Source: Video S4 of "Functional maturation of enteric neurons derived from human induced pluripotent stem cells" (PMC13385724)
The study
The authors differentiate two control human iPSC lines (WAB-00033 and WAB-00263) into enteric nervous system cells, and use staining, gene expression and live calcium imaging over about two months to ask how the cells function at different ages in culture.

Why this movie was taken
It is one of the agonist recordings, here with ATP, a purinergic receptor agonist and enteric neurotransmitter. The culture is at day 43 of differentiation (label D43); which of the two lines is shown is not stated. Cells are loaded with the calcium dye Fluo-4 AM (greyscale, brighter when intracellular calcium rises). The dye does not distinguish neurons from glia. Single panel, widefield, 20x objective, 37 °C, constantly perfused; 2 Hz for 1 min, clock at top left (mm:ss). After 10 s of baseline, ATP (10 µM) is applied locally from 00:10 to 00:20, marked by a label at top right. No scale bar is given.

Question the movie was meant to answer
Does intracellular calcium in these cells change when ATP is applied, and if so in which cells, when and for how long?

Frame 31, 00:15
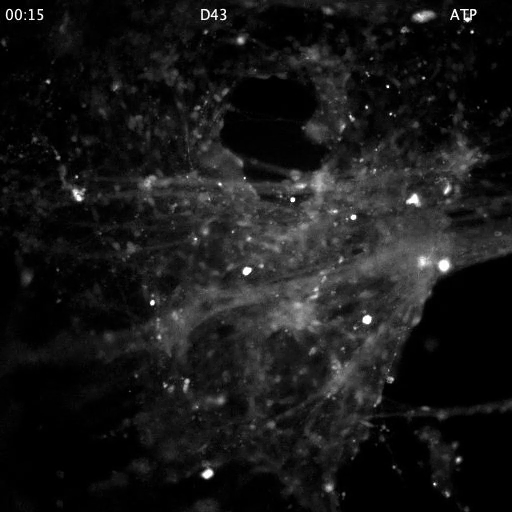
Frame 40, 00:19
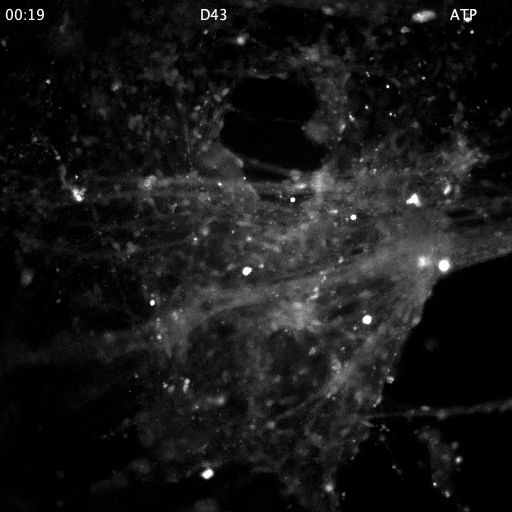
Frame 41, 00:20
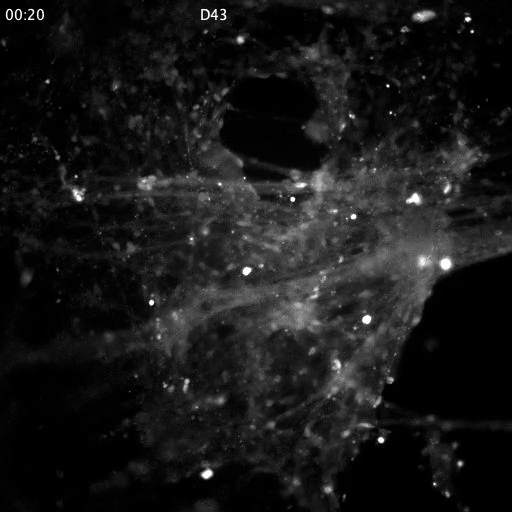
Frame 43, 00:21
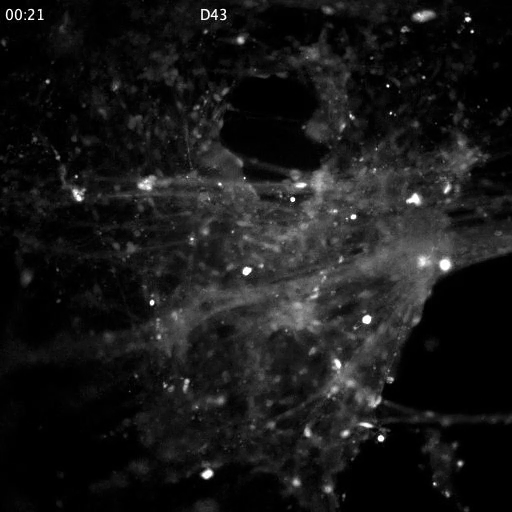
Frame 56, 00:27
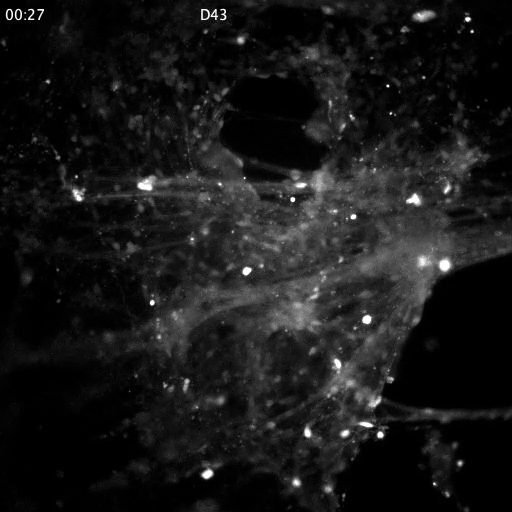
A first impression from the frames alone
The largest calcium response starts when ATP is switched off, in separate groups of cells almost together. Seen: about a dozen cell bodies in at least two distant places are dim at frame 40, brighten at frame 41 and keep climbing for seconds, with no front between them. Ten seconds of ATP had recruited only one or two cells. Inference: a shared trigger at the switch fits better than cell-to-cell relay. Candidates are late or redistributed ATP, a flow or shear change, or rebound when ATP is removed, for example on release from purinergic inhibition or as desensitised receptors recover. The background expects a response to ATP onset, so an offset response is unexplained and would be miscounted if scored simply as ATP-responsive.

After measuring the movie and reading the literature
Calcium jump coincides with a tug at switch-off
In one recording of human stem-cell-derived gut nerve cells, 11 cell bodies, 10 of them around the root of a hanging cable, rise in calcium in the half-second frame in which the ATP valve switches off and the liquid jerks the tissue; pulling is the likeliest trigger, but no control in the paper separates it from ATP.

What cannot be said comes first: nothing in the movies or the paper tests the cause. There is no vehicle switch, no blocker, no varied pulse, and local displacement, the one strain proxy I could measure, does not predict which regions respond.

What is seen is firm. Of 202 bright bodies, 13 step up at frame 41, the first frame without the ATP label, against 0 to 2 at 14 other frames; after setting aside two that may be motion, 11 remain. Ten lie around the root of the hanging cable and one on the far bundle. They are flat through ten seconds of ATP. Eight of 11 keep over 80% of their peak to the end; two fall to about 30%.

The first reader missed that frame 41 is also the largest mechanical event. The cable is thrown 19 pixels in one frame and does not fully return, and a filament and debris are no longer visible afterwards. A smaller, mostly reversed jerk at ATP onset gave 2 of 202 steps. The clustering at the cable root and the shared frame make pulling the likeliest trigger, about 45%, within 65% for any mechanical or flow cause.

Several results go against it. Tissue in the D43 high-potassium and DMPP movies jerks at switch-off without a calcium step (0 of 3 movies repeat it). The far bundle responds while barely moving. Later rise with distance hints at spread. I had argued that chemicals lag the valve by 1 to 3 s in other movies, but in this movie one cell rises in the very first ATP frame. Either ATP can arrive at once or that cell was also jerked; the lag argument is weaker for it, and redistributed ATP and rebound stay open.

Enteric neurons in primary culture are already known to respond to deformation and stretch, with shear alone weak. What is left as new is the cell source, in one recording, with sensing and injury not separated.

For the paper, Figure 3B is this field. Three of its four arrowed cells, mapped by eye, start at switch-off; the fourth shows only motion. The traces beside it rise during ATP and mostly decay by 45 s, which A2 and A3 do not. They may come from other cells, Figure S3D suggests genuine ATP responses exist, and Figure S4 does not reveal which cells were counted. A vehicle switch, varied pulse length, P2 and stretch-channel blockers and a dye-leak check would decide it.

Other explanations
1. Delayed or redistributed ATP, or ATP priming of a flow response: about 22%. For: published ATP traces lag about 4-6 s; a surge could carry ATP to new cells at the switch; (277,26) shows a fast effect at onset is possible. Against: 8 of 11 hold over 80% of peak during perfusion while the paper's ATP traces decay.
2. Rebound on ATP removal: about 7%. For: exact timing, if exchange here is fast. Against: these cells are flat through ATP, clustered at the cable root, and washout lags in S2.
3. Motion or focus alone: about 4% for the 11 cells; it does explain cable ROIs, debris dipoles and arrow cell A4, and perhaps the 2 blobs set aside.
4. Cell-to-cell relay after a first trigger: compatible with the distance trend and late faint cells; not resolved at 2 Hz.
5. Hidden time gap: about 2%.

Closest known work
Nearest: PMC4602087 (opened, passages), review. Same: enteric neurons in culture respond to tension with slow adaptation, and stretching cultured esophageal neurons gave a long-lasting calcium rise (citing Dong 2015, not opened). Differs: deliberate stretch, primary cells; it also says flow shear activates only about 8% of cultured neurons weakly.
PMC4569744 (opened, passages): cultured guinea-pig and human myenteric neurons fire when neurites or somata are probed; voltage dye, bursts about 1-1.5 s, not iPSC-derived.
PMC11363105 (opened, passages): mouse embryonic ENS, repeatable TTX- and 2-APB-resistant calcium rise to pinching; whole gut, compression.
PMC10090399 (search abstract only): rapid stretch of DRG axons.
PMC13385724 (source, opened): same field, shown as an ATP response.
Left as new: only the cell source (human iPSC-derived enteric cells, cell type unknown) and the accidental trigger, in one recording.

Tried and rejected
Cut, global drift, focus and saturation as the whole cause: rejected. Local displacement as predictor: negative. Same step in S1-S3: absent, though S2 and S3 jerk. A universal chemical lag on this rig: contradicted or at least not upheld by (277,26) in this movie. Arrow cell A4 as a calcium response: withdrawn. 'Mostly never recovers': narrowed to counts. Purinergic rebound in print: no direct hit.

